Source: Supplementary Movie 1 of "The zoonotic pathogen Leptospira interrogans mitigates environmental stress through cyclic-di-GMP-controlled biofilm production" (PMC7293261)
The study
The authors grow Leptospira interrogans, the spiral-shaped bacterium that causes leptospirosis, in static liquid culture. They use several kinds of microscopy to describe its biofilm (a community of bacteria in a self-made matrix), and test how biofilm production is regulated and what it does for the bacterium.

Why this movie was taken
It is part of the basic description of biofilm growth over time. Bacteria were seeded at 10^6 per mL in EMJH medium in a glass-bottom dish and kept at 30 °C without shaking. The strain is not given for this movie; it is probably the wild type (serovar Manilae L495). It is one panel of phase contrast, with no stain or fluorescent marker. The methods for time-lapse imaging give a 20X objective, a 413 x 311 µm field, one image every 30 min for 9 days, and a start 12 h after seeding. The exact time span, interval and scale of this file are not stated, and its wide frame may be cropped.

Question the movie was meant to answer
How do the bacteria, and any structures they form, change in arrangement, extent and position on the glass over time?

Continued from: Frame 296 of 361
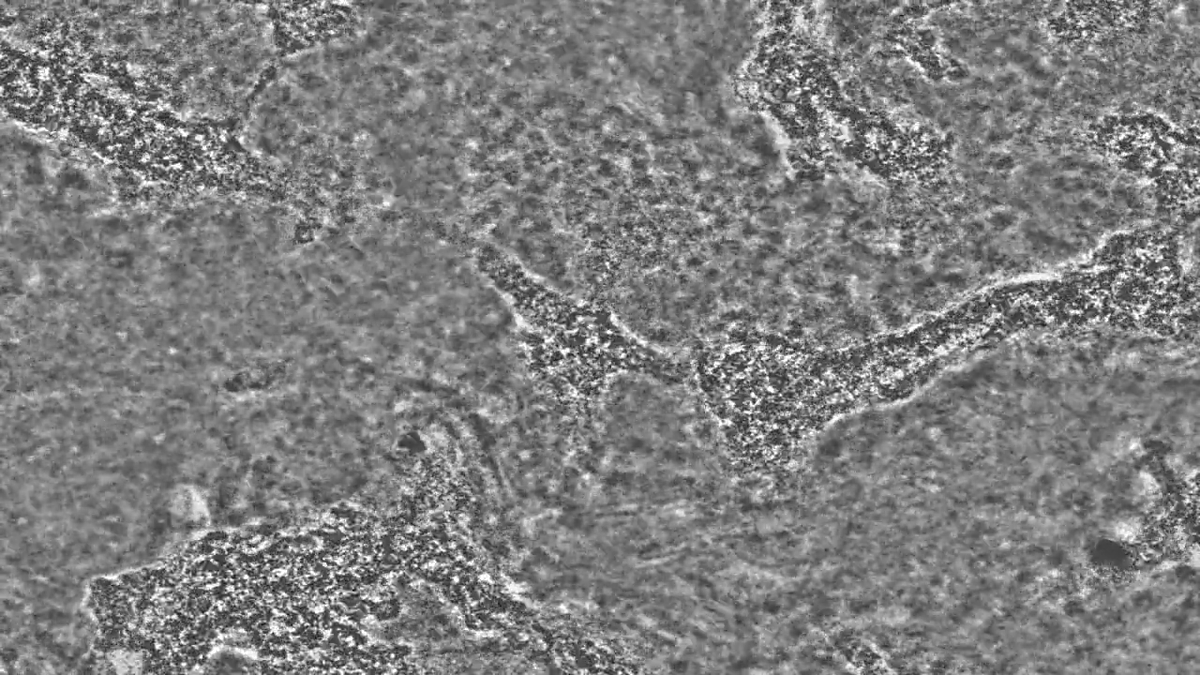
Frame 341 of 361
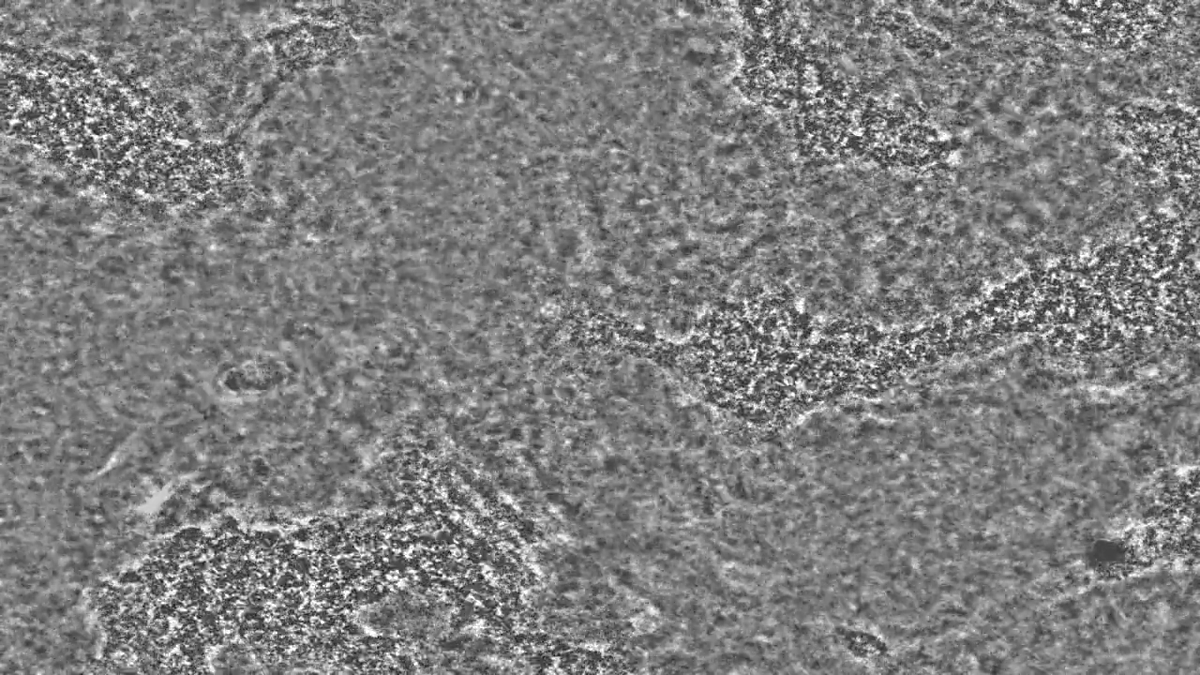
The leptospires' network is retracting after its cord came apart, so the break was probably real and not only a loss of focus as I had allowed. Both free ends withdraw: the upper-left mass loses its long taper and becomes blunt, while the triangular node beyond the gap shrinks over most of the interval to a ragged stub on the main junction. That junction loses its pointed lower corner and rounds up. Gradual recoil and blunting fit a cohesive, viscoelastic mass of cells and matrix relaxing once tension is lost. The node's material may have been drawn into the junction, but the junction does not clearly enlarge, so some cells may have dispersed or changed height.

The right arm persists, and the lower mass closes most of its bay late on, suggesting renewed compaction or filling. The diffuse granular patch fades without becoming a dense aggregate. Cord edges lose their bright halo, perhaps through flattening or slight defocus. Two compact bodies hold their places, so these movements belong to the network.

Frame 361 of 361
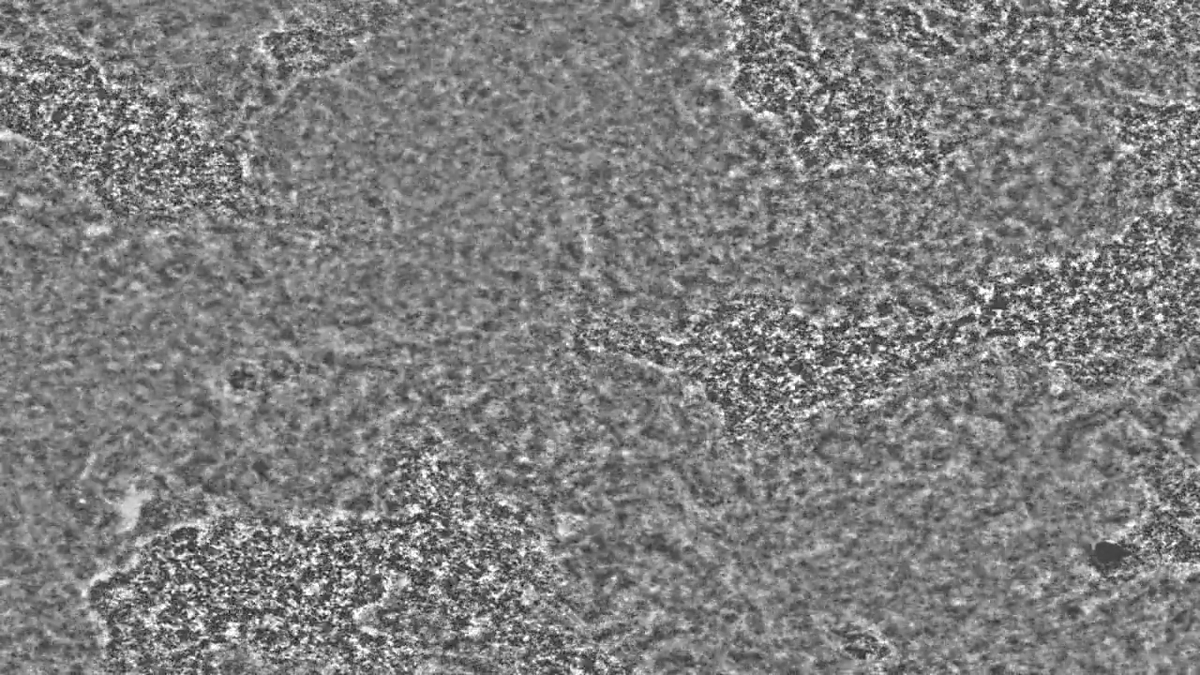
The leptospires' network has largely finished recoiling and ends the movie as a cohesive, nearly stationary biofilm whose dense parts are still filling in and partly spreading. The stub left by the broken cord shortens only slightly, while the main junction and the left and upper borders of the lower mass barely move. Such slowing fits a viscoelastic mass of cells and matrix that has released most of its tension.

The upper mass near the right arm broadens and its edges become less distinct, and the far end of the right arm thickens, with its narrow waist less evident. In the lower mass the last pale bay gradually fills while most of the outline stays put. Cells may spread or divide into these places, or overlying material may settle; a height change could contribute, but the open spaces elsewhere gain little dense texture, so a general change of focus explains it less well. The strand linking the upper-left mass to a small aggregate fades, through thinning or a change of height.

One isolated compact body keeps its place but gradually loses its outline, by dispersal or defocus; the other persists. Dense masses thus remain without wholesale dispersal. Their stable positions suggest anchorage, but attachment to the glass itself is still unproven.

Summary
*Leptospira interrogans* builds this biofilm mainly by sticking to itself while still mobile, and becomes positionally stable only later. Times assume 30-minute images, counted from the movie's start. At first, single spirochetes exchange at the imaging plane without lasting clusters. By frame 41 (about 20 h) small, probably bacterial clumps drift through, while single cells remain abundant; after an early dip their number reaches about three times the starting value by frames 90 to 110, so growth feeds the community. By frame 116 (2.4 days) more than twenty rod-fringed aggregates are present. Likely joinings of aggregates are caught at frames 134–135 and 154–156, and by frame 161 (3.3 days) large lobed bodies appear. These bend, meet and bridge at frames 167–169, and by frame 206 (4.3 days) cords and branches form a network that is already slowing; it has largely stopped travelling by frame 251 (5.2 days). Between frames 251 and 341 (to 7.1 days) a cord necks, parts and retracts while other masses persist. At frame 361 (7.5 days) dense regions remain in place, some still broadening. Matrix probably provides the cohesion, but phase contrast does not identify it.

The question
The movie answers this partly. Arrangement is clear: scattered cells (frame 1), small clumps (43, 55), rounded aggregates (116), lobed masses (161), then a connected network (206). Extent rises from almost nothing to roughly a sixth of the field covered by dense texture at 161 and about a third from 206 to 361, although blurred material between the masses makes late coverage approximate. Position also changes: early aggregates come and go between consecutive images (50–55, 69–71), arrangement becomes steadily more recognisable between images from about 170 to 206, and structures persist from 251, still deforming and retracting (296, 341) before slowing (361). Attachment to the glass, thickness, matrix content and the exact shares of division, collision and settling are not resolved, nor is wholesale dispersal shown.

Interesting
1. Aggregates appear and join while still mobile, and losing them leaves no visible cell footprint; one even picks up a drifting refractile body and keeps it (93–97). Cohesion may therefore precede attachment, unlike the conventional surface-first model of biofilms [PMC10474055]. I am confident about mobility and fairly confident about joining, less so about where aggregates originate. Fast three-dimensional imaging of mixed, differently labelled strains would separate collision from clonal growth.

2. The cord narrows, parts, and its ends withdraw by roughly 30 µm before nearly stopping. The network may be a viscoelastic material under tension, from flow, settling or cell activity. The study's companion movie shows discs opening into rings, attributed in its legend to collective contraction, so tension generated within the biofilm is plausible here. Confidence is moderate, because height changes could mimic thinning. Laser cutting, microrheology, and enzymes against candidate matrix components such as DNA would test this.

3. Late in the movie, spaces between dense masses become mottled in a pattern that partly repeats between images, sharp single cells are hard to see, and bays fill. Slow-moving biomass, as a thin film or at another height, fits this better than freely swimming cells, but confidence is low. Confocal stacks with membrane, matrix and viability stains, plus counts of cells in the liquid, would distinguish them.

